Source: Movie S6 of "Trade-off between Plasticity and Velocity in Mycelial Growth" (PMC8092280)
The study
The authors let hyphae of seven filamentous fungi meet channels 1 µm wide, narrower than the hyphae themselves, in a PDMS device, and film them to ask how tip growth rate and cell polarity relate to cell shape.

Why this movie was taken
It covers two plant pathogens, whose hyphae must penetrate between tightly connected plant cells. The caption lists two clips: Fusarium oxysporum (7 h), then Colletotrichum orbiculare (16 h), each at one frame per 20 min. They appear to be joined one after the other, so the clock should restart and the view change partway; the exact switch frame is not known. Images are greyscale, apparently transmitted light, with no fluorescent marker mentioned. Several parallel thin channels (50 or 100 µm long in this device type) run left to right, with wider spaces at both ends. Printed labels are upright in the first frame and turned sideways in the last. Minimal medium, 30°C stage. Scale bar 50 µm in both clips.

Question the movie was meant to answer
How do the hyphae of each species behave when they meet channels narrower than themselves, and do their shape or speed change?

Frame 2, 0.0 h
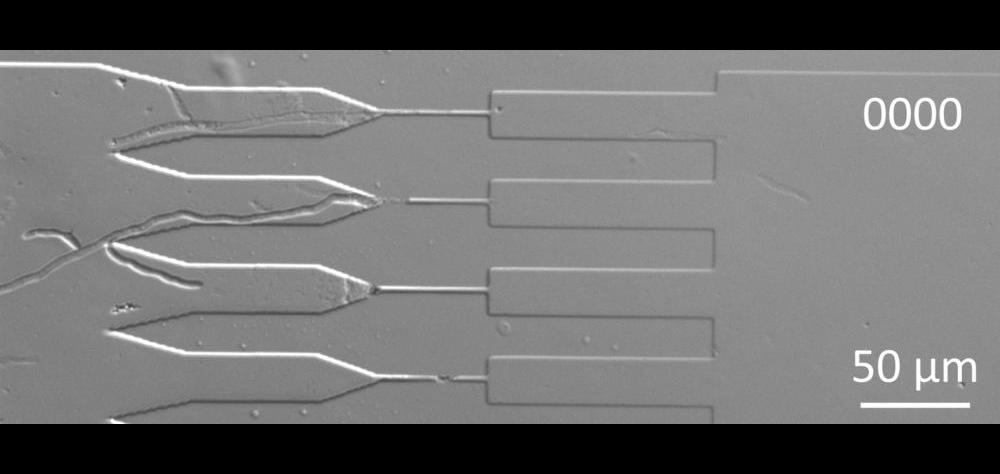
Fusarium oxysporum, a pathogen that invades plants through their roots, is growing here as hyphae: walled tubes that lengthen only at the tip. In filamentous fungi generally, microtubules and actin carry secretory vesicles to a cluster behind the apex, the Spitzenkörper. The vesicles deliver membrane and wall-building enzymes to the tip, while turgor pushes the still-soft apical wall outward. Tube width reflects how tightly that delivery is focused. The 1 µm channels, about 50 µm long here, test whether the tip can narrow its growth zone, keep its polarity and speed inside, and recover its normal shape on exit. This loosely mimics squeezing between plant cells.

The fungus is now at the threshold. One hypha, roughly 4 µm wide and so several times wider than the channel, has followed the wall of the second funnel to its neck. The first 15 µm or so of that channel has lost its even contrast, so the tip has probably already entered, though debris could look the same. A fainter, granular hypha runs toward the top neck, and a branch from the main hypha is starting into the third funnel. A short rod of hyphal width lies against the main hypha outside the funnels; it could be a branch or a separate piece. No hypha visibly emerges from any channel; the short, faint rod in the exit space connects to nothing and could be a fragment or debris.

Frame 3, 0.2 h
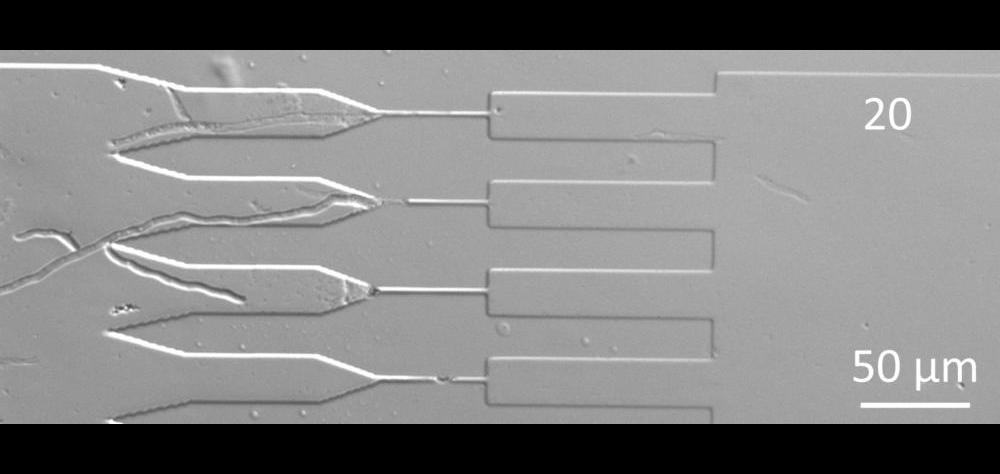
The colony is putting its growth into a free branch rather than into the hypha already at a neck. By the frame's clock 20 min have passed, and the branch in the third funnel has lengthened by about 20 µm, roughly 1 µm/min, at an even width and in a nearly straight line toward its channel. Its older, curved part kept its shape, so all the new wall was added at the apex, as expected of a polarised tip with steady vesicle supply. The short rod lying against the main hypha gained only about 4 µm, so it is alive but slow. Whether it draws on the same supply depends on whether it is really a branch, which is still unclear.

The hypha at the second neck did not visibly advance, and the uneven stretch at its channel entrance is unchanged. That weakens my suggestion of active entry: the tip may have stalled there, or the stretch may be debris. The fainter hypha at the top and the isolated rod also show no growth. The free branch gives a pre-channel speed for comparison.

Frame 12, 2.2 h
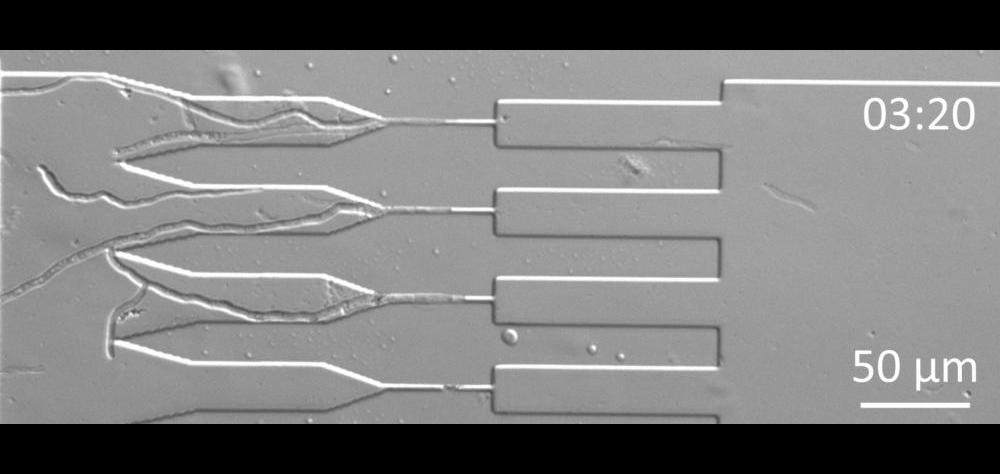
Fusarium hyphae are now growing inside channels narrower than themselves, so their tips stay polarised under compression, though more slowly. The hypha in the third funnel kept about 1 µm/min until it reached the neck near 01:20. A grey, filled stretch then extended down its channel to about 40 µm, at roughly 0.3 µm/min. Wall contact and a flattened apex probably restrict vesicle delivery or wall expansion. The second hypha had stalled rather than died: its channel filling stayed put until about 02:00, then crept to roughly 30 µm at 0.2 µm/min.

A new hypha ran through the top funnel at about 1.6 µm/min and reached its neck before 03:00. That channel had not changed until then and now fills at about 0.6 µm/min, so the newcomer is entering it, not the older, faint hypha. The fourth channel, which no hypha has reached, is unchanged. Nothing has exited.

After 02:20 the third hypha grew a lateral branch far behind its tip; slowed apical growth may have favoured it, but ordinary branching would look the same. The short rod beside the main hypha drifted and rotated freely, so it is a separate germling or fragment, and it now grows into the second funnel.

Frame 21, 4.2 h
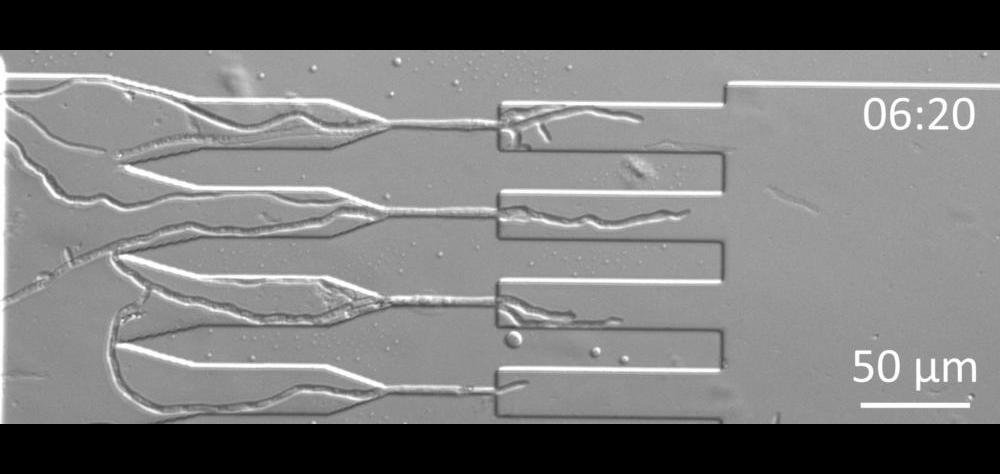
Fusarium tips come out of the channels alive and still polarised, so squeezing does not destroy the growth machinery. Three tips had emerged by 04:20. Past the exit, the second hypha regains roughly its former width and extends about 70 µm over two hours, near 0.6 µm/min, hardly faster than its last stretch inside. The top and third tips pause between 04:20 and 04:40 before moving on.

The third hypha's lateral branch offers an internal comparison: it grew at about 1.6 µm/min around the divider, was some 15–20 µm into the fourth channel by 05:00, then slowed and emerged by 06:20. It also shoved a particle lodged in that channel about 7 µm forward before growing past, so a confined apex still pushes.

Second tips appear at the third exit by 05:00 and the top exit by 05:20. Only one hypha had reached the third neck by 04:40, and no second one could have crossed in 20 minutes, so there the hypha itself branched in or just beyond the channel. Release or the preceding pause may favour this, but the second hypha stays unbranched.

The germling also lengthens from its rear end while its kinks stay fixed, so it has two growing poles.

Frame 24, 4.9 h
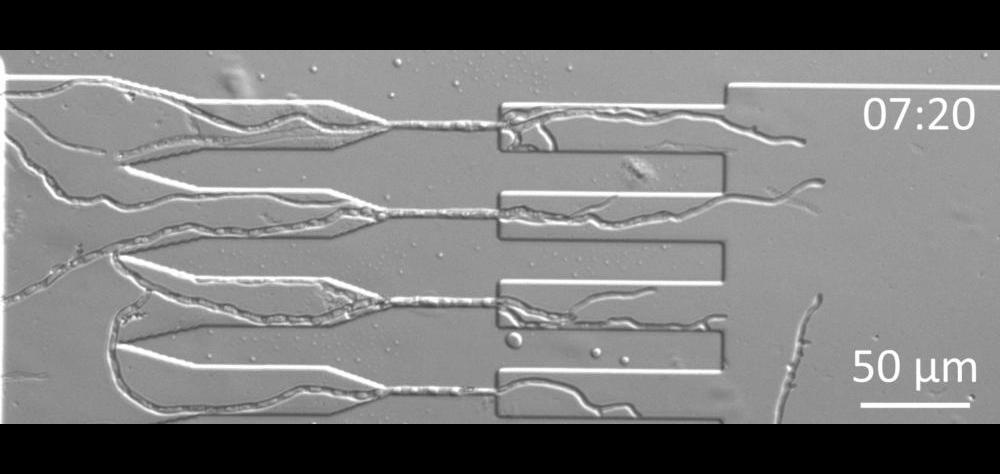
Once past the constriction, Fusarium regains speed as well as shape, so the apical growth machinery seems to suffer no lasting damage. Over this hour the leading top hypha averages about 1.3 µm/min. The second rises from about 0.6 to 1.1 µm/min, close to the rate of the colony's free branch before it met a channel, so recovery of speed lagged well behind recovery of shape. That hypha also starts a lateral branch well behind its tip by 07:00, and one of the third exit's tips branches from 06:40.

The fourth hypha leaves its channel at roughly 1.4 µm/min, then slows and deflects on meeting the chamber wall. A further hypha enters the exit space from outside the view, so its channel history is unknown.

Older hyphae become visibly compartmented, probably as vacuoles enlarge. In other fungi, basal vacuoles help fill mature hyphae while cytoplasm moves toward the tips. Several free tips also slow after 07:00; nutrient depletion is possible, but one interval cannot establish it.

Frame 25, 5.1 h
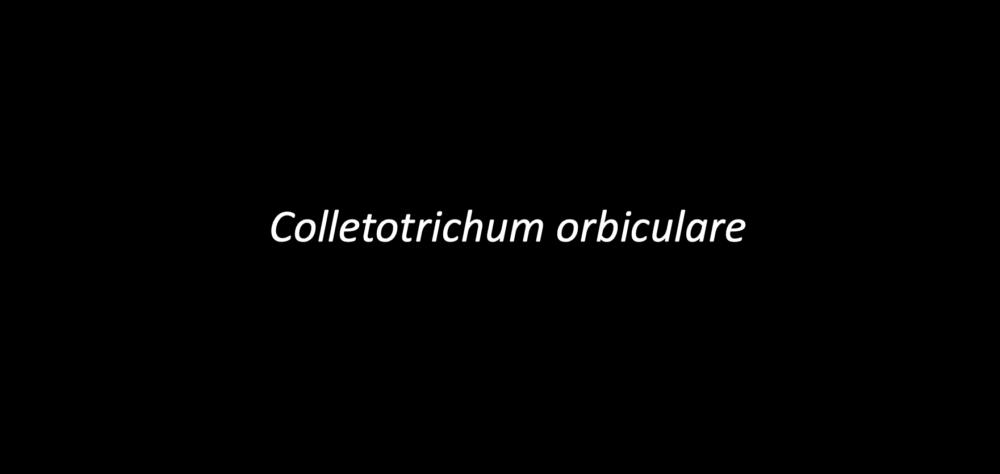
The Fusarium record ends here, with tips at 07:20 still polarised and hypha-shaped beyond the channels. A title card now introduces Colletotrichum orbiculare, so the blank field shows no biological change and the next clip is a separate culture. Whether the late slowing of some Fusarium tips was nutrient depletion or chance can no longer be tested.

Colletotrichum orbiculare causes anthracnose of cucurbits. On leaves it is known to breach the epidermis from a melanised appressorium, a swollen, high-turgor cell that pushes out a penetration peg much thinner than a normal hypha; Fusarium oxysporum usually enters roots without such a cell. Colletotrichum can therefore build narrow, polarised outgrowths, but ordinary hyphae in a channel may not use that programme. The points to compare are whether its tips stall at the neck, keep their polarity and speed inside, and regain their width on exit. The longer clip suggests slower growth, but that is a guess.

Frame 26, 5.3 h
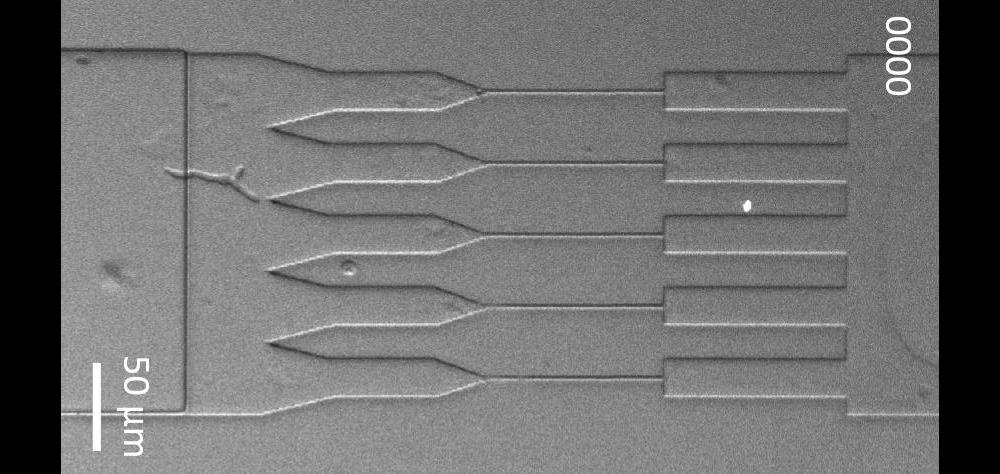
Colletotrichum orbiculare starts its record with a single young, branched hypha and no tip yet in a funnel, so this is the unconfined baseline. The hypha is roughly 3–4 µm wide, again several times the channel width, and it follows a wavier path than the straight Fusarium branch. Its main end lies at the point of the wall dividing the second and third funnels, so contact there may decide which one it enters. A side branch under 10 µm long sits a short way behind, so the fungus has probably already set up a second polarity site. The opposite end lies just across the step of the deeper inlet chamber; it could be the older end or another growing tip.

All five channels look empty. With a new clock at zero, growth rate cannot yet be judged. These channels are about 100 µm long, twice those used for Fusarium, so the longer recording need not mean slower growth, as I guessed.

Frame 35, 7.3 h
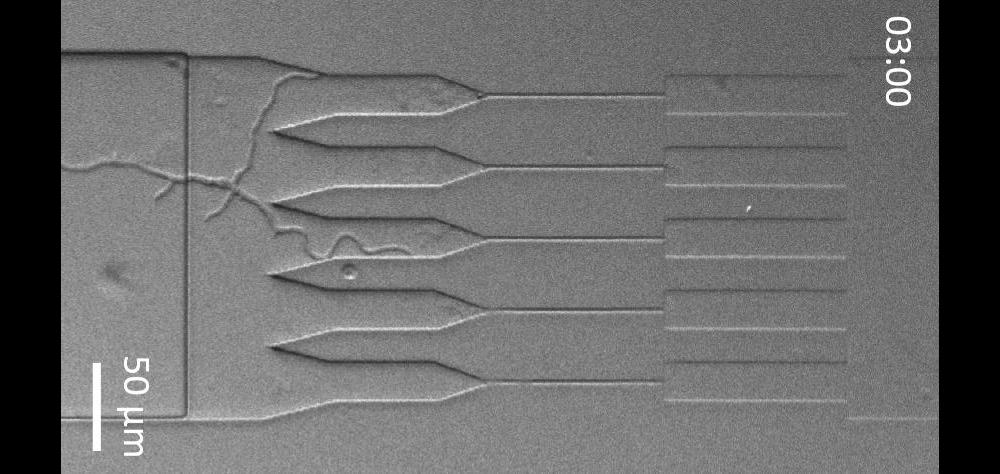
Colletotrichum is still growing unconfined, and it explores by branching and steering along walls; no tip has reached a neck. Its main tip entered the third funnel, turned at the far wall by about 01:40, and now follows it about 40 µm short of the channel. Its path adds roughly 100 µm in 3 h, near 0.6 µm/min, slower than Fusarium's free branch. Wall already laid down also shifted after contact, bowing by 02:00 and lying differently at 03:00, so the hypha is probably flexible enough to buckle while its tip pushes.

The side branch accelerates from about 0.25 to 0.9 µm/min and turns along the wall into the top funnel. Its vesicle supply probably increases as the apex matures. Two further branches arise behind it by 02:00 and 03:00, giving the colony more polarity sites.

The opposite end of the founding hypha is a growing tip too: it extended away from the channels and left view by 01:40. The colony therefore spreads in both directions.

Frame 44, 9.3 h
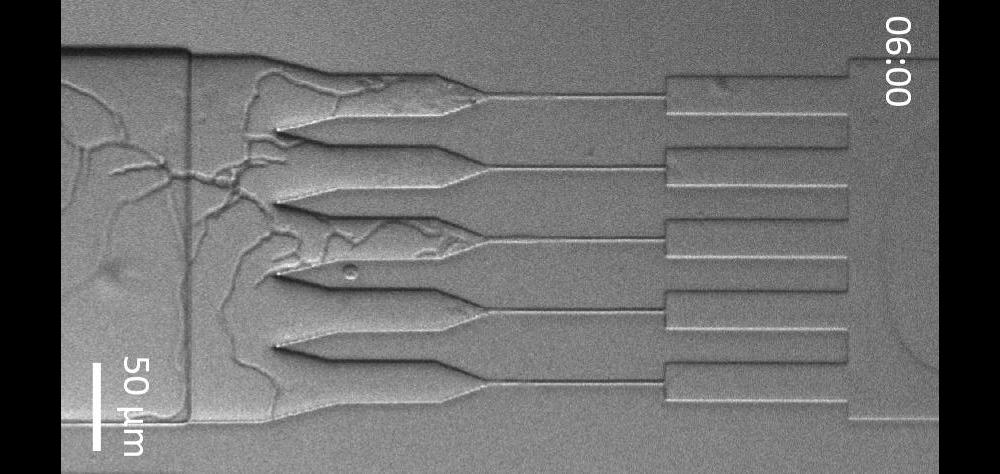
Colletotrichum has now entered two of the narrow channels, and it slows inside rather than at the door. The main hypha reached the taper of the third funnel by 03:20, hugged its wall to the neck and lay about 15 µm inside by 04:00. There its filling slowed to roughly 0.2 µm/min, standing near 35 µm at 05:40. The top hypha, hidden along its funnel wall after about 04:00, has part-filled its own channel to about 40 µm by 06:00. Channel contrast also faded and recovered everywhere with focus, but only these two carry a sharp boundary that moves forward. Compression probably limits vesicle delivery or wall expansion at the apex.

From 04:40 the hypha behind the third tip lifts off the wall, and several short, bent branches crowd that taper. New polarity sites may arise as the confined apex slows, though ordinary branching could look similar.

Free tips did not slow with them: one branch leaving the third funnel grows around two dividers to the outer wall beside the fifth at about 0.9 µm/min, arguing against a colony-wide shortage. Others spread through the inlet chamber, and two approach the second funnel.

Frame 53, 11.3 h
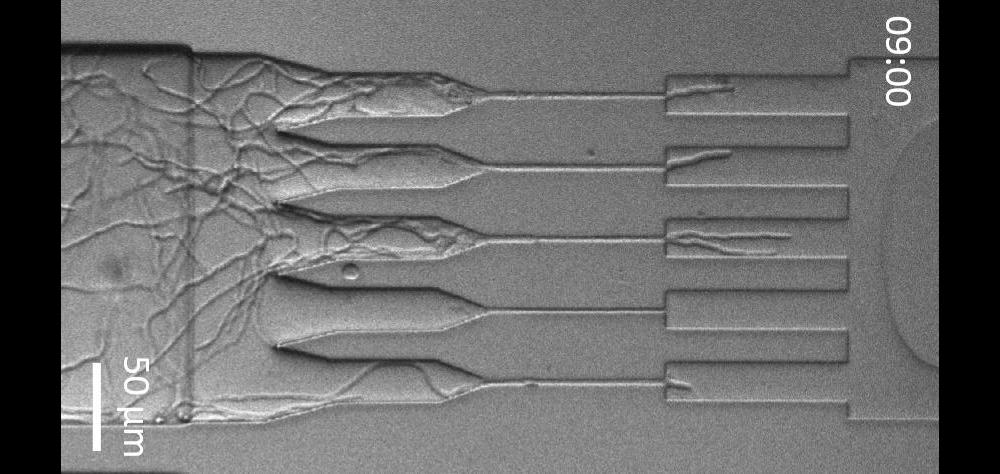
Colletotrichum now emerges from four channels narrower than its hyphae, but its transit speeds differ several-fold. The third hypha, inside since about 04:00, advanced at roughly 0.5 µm/min from 06:20 and came out only between 07:40 and 08:00, after nearly four hours. The top one moved at about 0.4 µm/min and emerged by 08:20. The second and fifth arrived much later and hardly slowed: they ran down their funnels at about 1.4–1.8 µm/min, entered near 07:40–08:00, covered the channel at about 1.6–1.7 µm/min, and emerged by 08:40 and 09:00. All four followed a funnel wall into the neck at some point, so alignment alone does not explain the difference. Tips already growing fast, fed by a larger mycelium, may keep their supply under compression.

Emerged tips have roughly normal width. The top and third extend at about 0.9 µm/min, the second at 1.5 µm/min, so the fast hypha stays fast. The third releases two tips of similar length, suggesting that the apex split near the exit, though two hyphae could have shared the channel. No dark, swollen appressorium is evident. Branching also fills the inlet, yet the fourth funnel and its exit remain empty.

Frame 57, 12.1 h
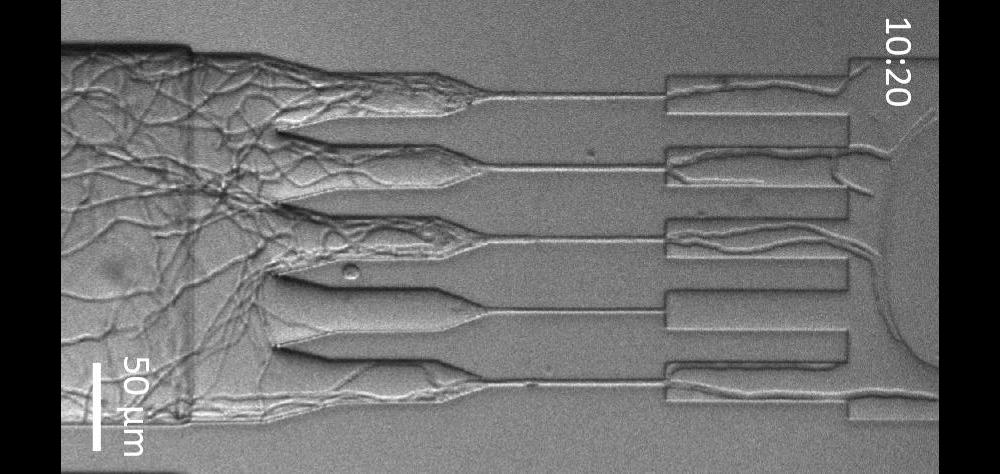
Colletotrichum tips extend beyond the channels as fast as the quickest tips did in the inlet, so a 1 µm neck still passes enough cytoplasm and vesicles to feed them. The fifth hypha rises from about 1.5 to about 2 µm/min and leaves view; the second exceeds 1.5 µm/min until 09:40, while the top, which was slow in its channel, holds about 1 µm/min. A growing mycelium behind them and fresher medium ahead could both contribute.

Each hypha probably also sets up new polarity sites just after release: second tips appear at the fifth exit by 09:20 and the second by 09:40. The fifth funnel seemed to have only one hypha at its neck then, favouring branching over channel sharing. The second hypha also branches farther out.

After the third pair meets the rounded chamber wall, their older parts bow sideways by 10:00, consistent with buckling under tip thrust, and growth continues along the wall. A thin hypha finally enters the fourth funnel.

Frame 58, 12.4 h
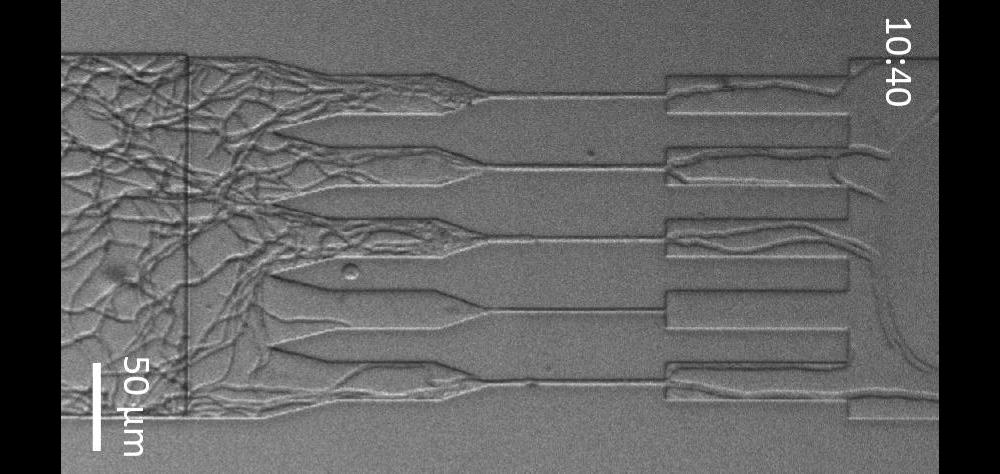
Colletotrichum makes only modest visible progress in these 20 minutes, mainly by starting to colonise the one lane it had left empty. The hypha in the fourth funnel lengthens by roughly 10 µm along the wall, about 0.5 µm/min, similar to early inlet growth; its tip is still about 75 µm from the neck, and that channel and exit remain empty. Late arrival here probably reflects which way the branches were steered rather than any difference in the constriction.

Past the channels, the second hypha's outer branch gains less than 10 µm as it nears the rounded wall, slower than the free tips earlier, while its sister already at that wall makes no clear advance. Wall contact could be limiting them.

The inlet mycelium looks suddenly much denser, but the focus has shifted toward it and the hyphae inside the funnels changed little, so much of that network was probably already there. The same shift makes the hyphae in the exit chamber fainter, which should not be read as decline.

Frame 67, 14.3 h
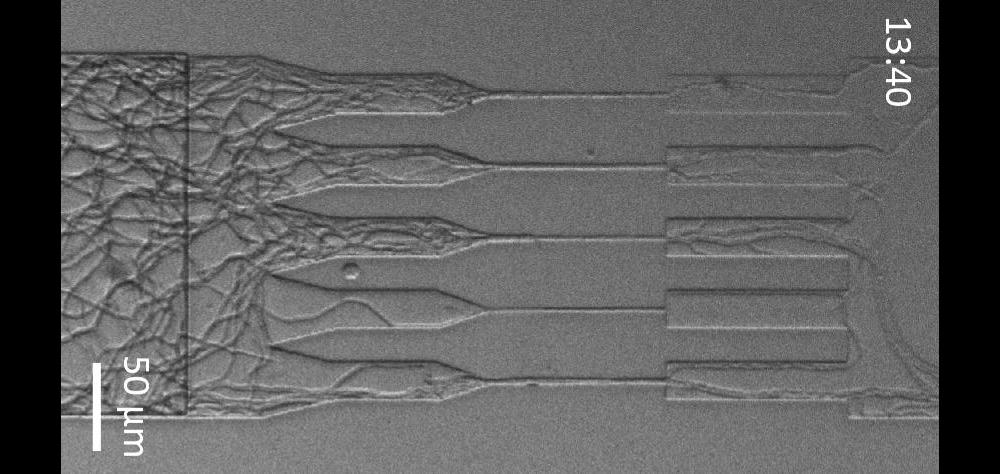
Colletotrichum has now entered its last open channel, so the constriction in the fourth lane is no barrier to entry; earlier it simply lacked a hypha. The fourth-funnel hypha bowed sideways by 11:20, probably buckling as its tip pushed against the wall, then grew hidden along the lower wall to the neck at about 0.6 µm/min. From about 13:00 a sharp-edged filled stretch lengthens in the channel, reaching roughly 30 µm at 13:40, at about 0.5 µm/min. Entry therefore costs this tip little speed, though it was already slow.

Another branch reaches the same lane from the far side. By 11:40 a branch of the fifth hypha has rounded the divider to the fourth lane's mouth, and a line then lengthens along that lane's upper wall toward the channel, so it probably grows back. Other branches curl around the second exit and crowd the corner beyond the fifth, as expected of a colony that keeps making new polarity sites after squeezing through.

The inlet thickens only gradually, mostly near its upper wall. Fainter hyphae past the top channels cannot be read as dying, because the chamber walls fade with them.

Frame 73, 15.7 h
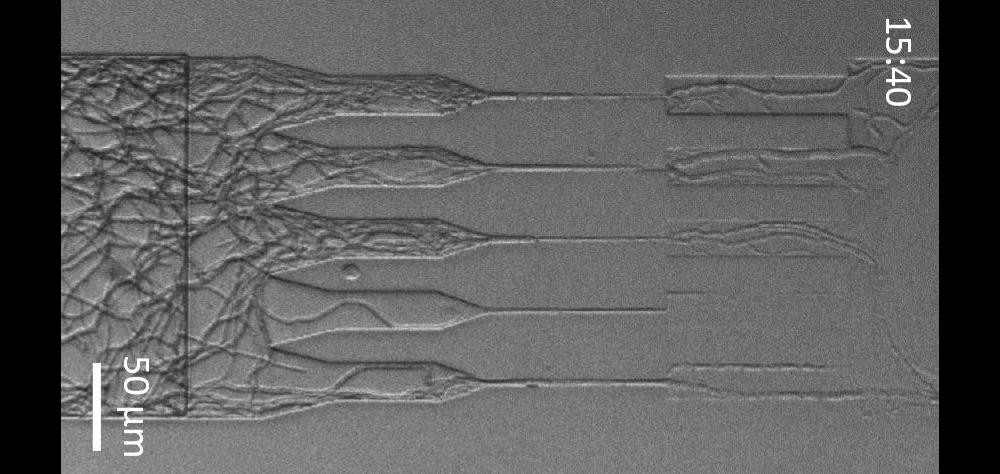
Colletotrichum's last confined tip stalls: the filling in the fourth channel advanced to about 40 µm by 14:20, then stayed there to the end, with no hypha emerging. It was still moving at about 0.4–0.5 µm/min just before, so the apex stopped well inside rather than at the entrance. Prolonged compression, a weak supply to this thin, late hypha or a local blockage could each explain it; a longer film would show whether it restarts.

Elsewhere the colony is in a slow, late phase and fills leftover space with branches. In the fourth exit, a thin filament bows about 5 µm away from the upper wall at 14:40. This strengthens my suggestion that a branch has grown back along that wall from the open chamber; its older part probably buckled as the tip pushed on. A short, straight branch, about 20 µm long, enters the fifth funnel from the divider, so the inlet mycelium still makes new tips.

Beyond the second channel, a short side branch and a small network at the outer corner become clear. A focus or contrast shift partly reveals them, so their age is uncertain. The same shift erases chamber walls, so fading hyphae are no evidence of death.

